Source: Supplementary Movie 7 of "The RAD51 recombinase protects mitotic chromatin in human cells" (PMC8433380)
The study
The authors ask whether RAD51, a DNA repair and replication protein, has a role in mitosis when cells enter it with incompletely replicated DNA, and whether this affects mitotic progression. They use synchronised human cell lines, drug inhibitors and live confocal microscopy.

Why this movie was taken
It is one of a set of U2OS movies comparing treatments. Cells stably express GFP-tagged Lamin B1 (green, nuclear envelope) and mCherry-tagged Histone H2B (red, chromatin). They were synchronised by double thymidine block, released into S phase with low-dose aphidicolin (0.4 µM, a DNA polymerase inhibitor causing mild replication stress), held at G2/M for 12 h with the CDK1 inhibitor RO3306, then released into mitosis with 20 µM B02, a RAD51 inhibitor, added directly after release. Companion movies show cells without aphidicolin, without B02, or with other drugs. Single panel; one image every 5 min; printed clock runs from 0 to 455 min. Scale bar 5 µm.

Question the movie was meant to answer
How does a cell given both treatments progress through mitosis, and how long does it take?

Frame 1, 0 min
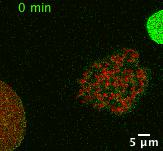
This U2OS cell is entering mitosis after replicating its DNA under mild polymerase inhibition, so it may carry stretches that were never finished. Normally, CDK1–cyclin B drives chromosome condensation and phosphorylates the lamins so that the nuclear envelope comes apart. Microtubules then capture the kinetochores, and the spindle checkpoint delays anaphase until every chromosome is attached. In other work, under-replicated regions can still be copied in early mitosis by repair-type synthesis, and sister chromatids left joined there can form bridges. B02 blocks RAD51 as the cell leaves the CDK1 block, testing whether RAD51 helps at this late stage and whether its loss changes the length of mitosis.

The central cell is in late prophase, on the point of nuclear envelope breakdown. H2B marks many separate, condensed clumps and short threads, still spread over a nucleus-sized area about 25 µm across and not yet gathered on a plate. Lamin B1 has no distinct rim, but it still fills that same area and drops to background within 2-3 µm of the outermost chromosomes. The lamina is therefore probably being dismantled while its subunits have not yet escaped into the cytoplasm. The two neighbouring nuclei are smooth-edged with no condensed chromosomes, which fits interphase; their very different Lamin B1 levels probably reflect variable transgene expression.

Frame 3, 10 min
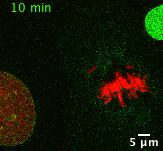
The cell has completed nuclear envelope breakdown and built a working spindle, which is now pulling the chromosomes toward its equator. Breakdown falls between 0 and 5 min: by 5 min Lamin B1 has spilled several micrometres past the chromosomes, and the scattered H2B clumps have drawn into one compact cluster with stragglers around it. By 10 min most chromosomes form a ragged band about 20 µm long, seen roughly edge-on, and Lamin B1 is weaker among them than in the cytoplasm around them, as expected once free lamin is dispersed and the spindle fills the middle of the cell.

Congression probably combines microtubule capture at kinetochores with motors that slide chromosomes along the spindle. It is incomplete: one chromosome lies several micrometres off the band, another small piece sits to one side, and an arm-like rod projects from the opposite face. This is late prometaphase, and such unaligned chromosomes would be expected to keep the spindle checkpoint active. Stragglers are also common in unperturbed cells at this stage, so neither drug has visibly blocked early mitosis.

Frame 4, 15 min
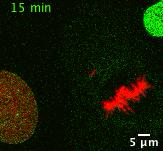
The spindle has brought nearly all the chromosomes onto a metaphase-like plate: the H2B band is straighter and tighter than at 10 min, and the small piece beside it has either joined or left the focal plane. Arms still fringe both faces, as expected when kinetochores are held at the equator and the arms trail free.

One chromosome, or a fragment, has not congressed. It barely moved while the plate tilted by roughly 15–20° and shifted away from it, so the gap has widened to more than 10 µm. The tilt probably reflects the spindle turning as cortical dynein pulls on astral microtubules. At that distance the straggler may lie near or behind a pole, perhaps unattached or held from one side only, though spindle poles are unlabelled. An unattached kinetochore there would keep the checkpoint on, and the plate shows no sister separation. A single straggler cannot be assigned to either drug.

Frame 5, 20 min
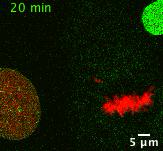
The spindle still holds the plate in metaphase while the outlying chromosome, or fragment, begins to move inward. The straggler has advanced about 4 µm and turned, narrowing its gap to the nearest part of the plate from about 10 to 6 µm. The plate end nearest it hardly moved, so plate rotation alone does not explain the approach. It is therefore unlikely to be an inert fragment left outside the spindle. Probably its kinetochore now has microtubules, with CENP-E sliding it along the spindle, though chromokinesins pushing on its arms or a shift of the whole spindle could also contribute.

The plate has turned another 15–20°, and its long arms have mostly drawn in, leaving a more even band with a faint projection at one end. Tighter alignment or a different optical slice could explain this. Sisters have not visibly separated, as expected if the checkpoint is waiting for the straggler. At 20 min this is not evidence of an abnormal delay.

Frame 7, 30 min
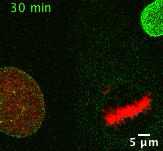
The spindle keeps the cell in metaphase, with a well-ordered plate but one chromosome, or fragment, still out. By 25 min the H2B plate had become narrower and straighter than at 20 min, consistent with balanced tension on most sister kinetochores. It has since bowed slightly, with arms still fringing it, and no sisters have parted.

The outlier travelled about 6 µm over these 10 min and reoriented twice, but the plate also turned about 13°. Measured from the plate's long axis, the outlier stays 11-12 µm away, having moved mainly sideways, from beyond the plate's edge to over it. This weakens my earlier reading of CENP-E-driven congression: it may instead be carried with the turning spindle or drawn toward a pole by dynein.

If it has an unattached kinetochore, that could be holding the checkpoint on. An unresolved attachment is plausible, but 30 min is still too early to call a delay or credit either drug.

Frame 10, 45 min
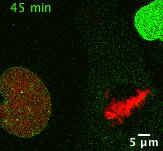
The cell is still in metaphase, but the half of the plate nearest the outlier has lost its tight alignment. That half broadened from about 5 µm to 7–8 µm by 40 min and has stayed open and ragged, with H2B-marked arms or chromosomes projecting from both faces, while the other half remains narrow. Kinetochores there may be oscillating more, or attachments being corrected, but a twisted plate cut obliquely would look similar. There is no anaphase: no two sister sets have separated.

The outlier closed its gap to the plate edge in two different ways. To 35 min the plate mostly swung and widened toward it, taking the gap from nearly 6 to under 4 µm. Between 35 and 40 min the outlier itself moved about 3 µm toward the plate, leaving about 2 µm, and then stalled. That step, with its distance from the plate's axis falling from about 11 to 8 µm, is better evidence of congression than before. Its dimming could mean drift out of focus.

A checkpoint signal from the outlier or the loose half could explain the wait. In the companion vehicle-only and B02-only cells, sisters had already parted by 35 min, so delay is becoming plausible here without being shown.

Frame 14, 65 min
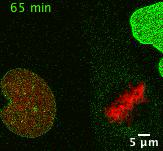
The spindle has probably brought its last outlying chromosome, or fragment, to the plate, yet the cell remains in metaphase. The outlier moved about 5 µm by 50 min, almost touching the end of the loose half, and by 55 min it was no longer separate: a ragged H2B projection sat where it was heading. The stall I described was therefore brief. Loss from the focal plane cannot be excluded, but the approach favours capture and congression.

The plate has not tightened. It turned another 10–15°, the once-narrow half broadened, and dim arms or chromosomes project from both faces, including one beneath the loose half since about 55 min. Some chromosomes may still be poorly aligned, although a tilted plate would look similar.

No sister sets have separated. In other vertebrate cells anaphase follows the last attachment by roughly 20 min, so the checkpoint could still be switching off. At 65 min, mitosis looks longer than usual for U2OS, but neither drug can be singled out without the companion movies.

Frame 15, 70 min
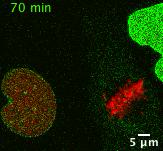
The cell is still in metaphase, and the spindle has not settled its chromosomes into a tight plate. The H2B band keeps its tilt and its length of about 18–20 µm, but its middle and once-narrow half have widened, so most of it is now roughly 7–8 µm thick. No clear midline gap divides it into two sister sets, so anaphase cannot be called. Looser tension or continuing kinetochore oscillation could broaden the plate, as could a tilt that shows more of its face.

The larger projection beneath the loose half is gone, either drawn in or out of focus. Small, faint H2B specks now lie a few micrometres off that end and below the plate. They could be arm tips or poorly aligned chromosomes, but one noisy frame cannot establish new stragglers. Lamin B1 shows no rim re-forming around the chromosomes, consistent with CDK1 still being active. The checkpoint is therefore probably unsatisfied, or only just being silenced.

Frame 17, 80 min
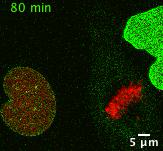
The cell remains in metaphase, and simple slowness in switching off the checkpoint is becoming a weaker explanation. About 25 min have passed since the large outlier apparently joined the plate, slightly beyond the usual 20 min or so to anaphase, yet H2B still forms one band with no sister separation. Lamin B1 shows no rim around it.

The plate has narrowed somewhat since 70 min and now bows. Arms or short chromosome pieces fringe its convex face, mainly at the end nearest the bright neighbouring nucleus, so alignment is improved but still imperfect.

The faint H2B speck off the opposite face has persisted since 70 min, about 5 µm from the plate, making noise less likely than I suggested. The speck beyond the plate's end did not persist. The remaining one could be a poorly aligned chromosome keeping the checkpoint active, or a fragment; only one with an unattached kinetochore would signal. A delay looks increasingly likely, but its cause is unresolved.

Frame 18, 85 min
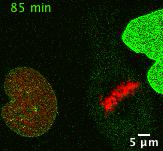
The spindle has pulled the chromosomes into a tighter metaphase plate, but the cell still has not started anaphase. The H2B band has narrowed from about 7 to 5 µm at nearly unchanged length, lost most of its bow, and drawn in the arms that fringed its convex face. More even tension across sister kinetochores would do this, although a more edge-on view after a small spindle roll would look similar. The plate has loosened and tightened before, so this alone does not predict anaphase.

The faint speck off the opposite face is no longer visible; it may have congressed or left focus, so it no longer gives a clear reason for the wait. Instead, a short H2B projection now stands about 2–3 µm off the plate at the end farther from the bright nucleus, probably a trailing arm or a chromosome slipping from alignment. With no sister separation and no Lamin B1 rim, the checkpoint is probably still holding APC/C-Cdc20 back, and the delay continues to lengthen.

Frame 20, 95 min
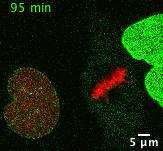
The spindle briefly holds its chromosomes in the tightest plate so far, then loses that order without triggering anaphase. By 90 min the H2B band had narrowed to about 3–4 µm and looked straight, as expected when most sister kinetochores are under balanced tension. By 95 min it had widened again, mostly at its ends, and a knob stood 2–3 µm off the face opposite the earlier projection. The knob could be a trailing arm or a chromosome leaving alignment, and plate tilt may add to the widening.

In the last 5 min the whole plate also moved about 6 µm, roughly perpendicular to its length and with little rotation. Uneven dynein pulling at the cortex could shift the spindle along its axis this way, though movement of the whole cell may contribute.

With no second sister set and no Lamin B1 rim, the cell is still in metaphase. Repeated tightening and loosening suggests attachments are not stably maintained, perhaps keeping the checkpoint active, but cohesion fatigue during a long metaphase could eventually look similar.

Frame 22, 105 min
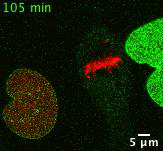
The spindle again loosens and re-tightens its metaphase plate, and it also swings and shifts as the cell changes shape. By 100 min the plate has moved about 7 µm, turned about 15° and broadened, especially at the end near the bright neighbouring nucleus. By 105 min it has nearly stopped travelling, turned a little more and narrowed to 3-4 µm. The widest part of the Lamin B1 haze that marks the cytoplasm has travelled with the plate, while the cell drew in the process ahead of it and left a tapering tail behind. Shape change of the cell therefore carried much of this shift, and dynein pulling at the cortex may have added to it, since the haze now extends much farther on one side of the plate. Plate roll could add to the width change.

Alignment is still poor: H2B-marked arms or chromosomes hang 3–4 µm from the end far from the bright nucleus, and others project from both faces. Two faint H2B specks, newly visible, lie about 9 µm off opposite faces, perhaps chromosomes or single chromatids near the poles. Unattached kinetochores there would sustain the checkpoint, and early cohesion fatigue is possible, but one frame settles neither. Anaphase has not begun.

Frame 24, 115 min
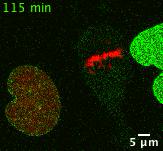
The spindle still holds the cell in metaphase, aligning most chromosomes tightly while others stay off the plate. By 110 min the H2B band had thickened near the bright neighbouring nucleus. By 115 min it is thinner, about 3 µm across in most places, but several pieces lie 3–5 µm off the face toward the longer side of the cytoplasm, at least two looking detached in this plane. They may be chromosomes losing stable attachment or being corrected, or arms whose links to the plate are out of focus.

The faint specks from 105 min were probably real chromatin: one stayed about 9 µm out until 110 min, then closed to 5–6 µm, while the other closed to about 6 µm by 110 min and can no longer be identified securely. Moving inward suggests congression and gives little support to cohesion fatigue, which would tend to scatter single chromatids poleward.

With no paired sister sets and no Lamin B1 rim, ongoing attachment problems probably sustain the checkpoint. The delay is now clear for U2OS, though its cause is not.

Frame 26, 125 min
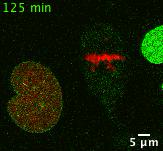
The spindle keeps most chromosomes tightly aligned while it turns, but it still cannot bring the same few into line. The plate rotated about 15-20° over these 10 min, mostly after 120 min, and straightened. H2B remains a single band about 3 µm thick in its narrower parts, so sisters have not visibly separated, and Lamin B1 remains diffuse.

Two groups of chromatin still project about 4-5 µm from the face toward the longer side of the cytoplasm. Both now seem joined to the plate by thinner stretches, so the "detached" look at 115 min was probably partly a focal-plane effect. They could be long arms trailing from aligned kinetochores, or chromosomes with faulty attachments; only the latter would feed the checkpoint.

The faint speck off the opposite face has gone from about 5 to nearly 8 µm away while dimming. The congression I inferred was therefore not sustained, and I set cohesion fatigue aside too readily. If it is a chromosome with an unstable attachment, it could help explain the continuing arrest.

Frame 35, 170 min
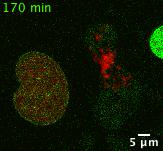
The cell has lost its metaphase plate after about two and a half hours and has probably begun to leave mitosis without sorting its sisters into two matching sets. At 135 min a piece of chromatin stood about 7 µm off the face toward the longer side of the cytoplasm, and it moved steadily outward to about 15 µm by 150 min, so it was not a trailing arm. The plate itself persisted until about 150 min. The H2B band then broke into clumps, shortening from about 14 to 9 µm by 160 min, while strands stretched from it and other chromatin moved out on the opposite side.

Over the same minutes the cell narrowed around the chromatin, from about 20 µm across at 130 min to about 10 µm at 160-170 min, between two lobes of Lamin B1 haze. This is probably a cleavage furrow, which would mean that CDK1 activity was falling, though the haze outlines the cell only roughly. By 170 min an irregular mass sits in the constriction, with looser chromatin on both sides.

In HeLa cells held at metaphase, cohesion fatigue also starts with a few H2B masses leaving the plate, but those cells stay arrested with cyclin B retained (PMC3149067). Fatigue may therefore have begun the scattering, with disordered, bridge-linked anaphase following; spindle collapse is possible too. With chromatin still clumped and no Lamin B1 rim, mitotic exit is not complete.

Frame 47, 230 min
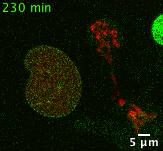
The cell is probably leaving mitosis by drawing still-connected chromatin out into two masses. Through 200 min, H2B-marked clumps stayed strung along the axis over 30–35 µm, with one dense mass held at the waist between the two lobes of Lamin B1 haze. By 205-210 min the middle had drawn into taut strands. Between 210 and 220 min the centres of the two masses moved from roughly 22 to 33 µm apart, joined by a thin bridge. That is farther than a spindle usually carries chromosomes, so the two cell halves may be crawling apart as the Lamin B1 haze flattens and spreads. One mass is broad and loose and the other compact, but the two carry broadly similar amounts of H2B in this plane.

A persistent bridge fits sister chromatids that were still linked when the halves pulled apart. Under-replicated DNA is plausible; catenanes, fused chromosomes or furrowing across unseparated chromatin remain possible. Cohesion fatigue could have contributed by scattering some chromosomes while others stayed paired at the equator.

By 230 min the bridge is thinner and gapped, either breaking or leaving focus, and a bead beside the compact mass could become a micronucleus. Lamin B1 is starting to rise over that mass, but no clear rim or completed cytokinesis is visible.

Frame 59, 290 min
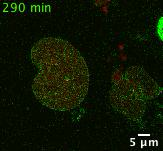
The cell has now left mitosis about four hours after this movie began, rebuilding an interphase nucleus in at least one half. By 240 min Lamin B1 coated the compact mass, which had rounded lobes. By 290 min its visible area had about doubled, from roughly 180 to 350 µm² (about 15 to 23 µm across), and its H2B had become dim and diffuse. Its total H2B signal hardly fell, so the dimming reflects the same chromatin spreading into a larger nucleus. Low CDK1 activity would allow this lamina assembly, decondensation and swelling by nuclear import. The lobes probably reflect an envelope sealing around scattered chromosome groups.

The other mass lagged: a faint Lamin B1 arc appeared by 250 min, but its H2B stayed bright and clumped through 260 min before it moved largely out of view. Uneven local exit is possible, though a thicker, rounder cell half would look similar.

Beaded H2B remnants persist between the halves, with a bead now against the new nucleus as a bud or possible micronucleus. The gap at 230 min was therefore no proof of breakage. These remnants show little Lamin B1, as in other cells, where bridge chromatin often assembles a defective lamina. Abscission remains unshown.

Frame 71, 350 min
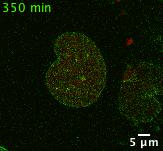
The cell is settling into interphase, and the chromatin bridge between its halves may finally be giving way. At 300 min, a rod of H2B about 6-8 µm long lay 8 µm from the bud on the visible daughter nucleus. It stayed about that far off until 330 min while shortening, then became a round bead about 3 µm across and retreated to 13-14 µm by 345-350 min. Release after breakage, by nuclease or mechanical tension, would allow this. The retreat took about 15 min, though, so the halves may also have been moving apart with a strand too thin or out of focus to see. With no membrane marker, abscission remains unproven.

The nucleus has stopped swelling: its longest visible dimension stays near 27 µm from 290 min on, although part of it lies out of view. Lamin B1 folds between its lobes have blurred. The bead against it spread into a dimmer patch that has travelled with the nucleus, favouring an attached bud over a free micronucleus. The other daughter's chromatin still looked bright and clumped at 300–310 min, supporting slower decondensation there, before it largely left view.

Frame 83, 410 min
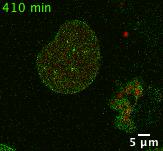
The daughter nucleus is now collapsing about two hours after it re-formed, most likely because the cell is dying, probably by apoptosis. Up to 370 min it stayed large and dim, with its bud still attached. At 380 min its indentation deepened and Lamin B1 gathered into bright folds there. By 390 min it had shrunk into a narrow C shape with H2B clumps in the constriction, and by 410 min it was a ragged body about 14 by 23 µm holding many small condensed clumps. Executioner caspases could drive such shrinkage and fragmentation, but without a caspase marker, violent deformation or rupture of a lobed nucleus is not excluded. Mitotic re-entry fits poorly, since Lamin B1 concentrates instead of dispersing.

My 350 min reading that this cell was settling into interphase was premature. Bridge damage, the long mitosis and drug toxicity are all plausible causes. The neighbouring interphase nucleus stays smooth, arguing against general imaging damage. The H2B bead remains separate, consistent with a broken bridge; the other daughter's fate is unseen.

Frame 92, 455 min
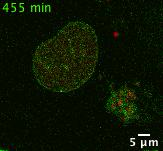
The daughter nucleus does not recover: it continues to collapse, and the cell is probably dying. It kept its C shape until about 430 min, then drew into a rounder mass, shortening from about 20 to 16–17 µm by 455 min. H2B stays in small condensed clumps, and Lamin B1 is granular among them with no continuous rim, so the lamina has probably come apart. Caspases cleave lamins in other apoptotic cells, but the slow compaction without smooth, separate apoptotic bodies makes classical apoptosis less certain than I suggested; mechanical collapse or another form of death could fit.

The H2B bead stays condensed, compact and without visible Lamin B1, so this bridge remnant has probably not become a functional micronucleus. The neighbouring nucleus remains intact.

This doubly treated cell spent over two hours with a plate, divided through a bridge, and began rebuilding a nucleus only near 230–240 min. The companion B02-only cell separated its sisters by 35 min, and the aphidicolin-only cell did so at 95 min, about 80 min after its envelope broke down. The long arrest and disordered exit here therefore look like a combined effect, but with one cell per condition this needs many cells, and it does not show what caused the collapse.

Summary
During mitosis, CDK1 activity keeps chromosomes condensed and the lamina apart while the spindle aligns sister chromatids. The spindle checkpoint holds off anaphase until kinetochores are attached. At 0 min this cell had condensed chromosomes with Lamin B1 still confined to the nuclear area; the envelope broke down by 5 min. Its spindle gathered most chromosomes onto a plate by 10-15 min, but an outlier stayed off until about 55 min. The plate then loosened, tightened, turned and shifted, with chromatin repeatedly projecting from it, so unstable attachments probably kept the checkpoint on. Chromatin began leaving the plate for good at about 135 min, and from about 155 min the plate broke up without two matching sister sets while the cell narrowed around it. Chromatin stretched into two masses joined by a bridge at 210-220 min. Lamin B1 coated one mass by 240 min, and that nucleus swelled and decondensed by 290 min. The bridge may have broken between 330 and 350 min. From 380 min the new nucleus shrank and clumped, and by 455 min the cell was probably dying.

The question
The movie largely answers it for this one cell. Progress was slow and abnormal: envelope breakdown by 5 min, a plate from 10-15 to about 150 min (frames at 45 and 95 min), loss of the plate without orderly anaphase (155-170 min), bridged chromatin pulled apart (210-220 min), and a nucleus rebuilding from 230-240 min. Breakdown to Lamin B1 return therefore took nearly four hours. In the companion movies, the vehicle-only and B02-only cells separated their sisters by 35 min and regained Lamin B1 by about 45-50 min. The aphidicolin-only cell separated its sisters at 95 min, about 80 min after breakdown, and regained Lamin B1 by about 110 min. Each divided into two clear sister sets. So B02 alone did not delay its cell, aphidicolin did, and both together gave the longest and most disordered mitosis of these four. One cell per condition cannot establish this, nor that RAD51 loss rather than another effect of B02 was responsible. Anaphase onset here can only be bracketed, at roughly 150-165 min.

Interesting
First, the plate repeatedly loosened and re-tightened, and moved about 13 µm between 90 and 100 min as the cell body changed shape around it. Unstable attachments could explain the loosening, and cell rounding with unbalanced dynein pulling the shift; plate tilt contributes uncertainty, so my confidence is moderate. Volumetric imaging with kinetochore, tubulin and Mad2 markers would test it.

Second, the H2B bead left between the halves stayed condensed without visible Lamin B1 to 455 min. It may be a bridge fragment that never built a functional envelope. Its persistence is clear, but its origin is less so. Centromere probes, EdU labelling, PICH or UFB staining, and an import reporter would show what it contains and whether its envelope works.

Third, a nucleus re-formed, swelled, then collapsed about two hours later. Bridge damage, the long arrest or drug toxicity could trigger death; collapse is clear, mechanism uncertain. Caspase and membrane-integrity reporters, caspase inhibition, and comparing bridged with unbridged cells would help separate these.

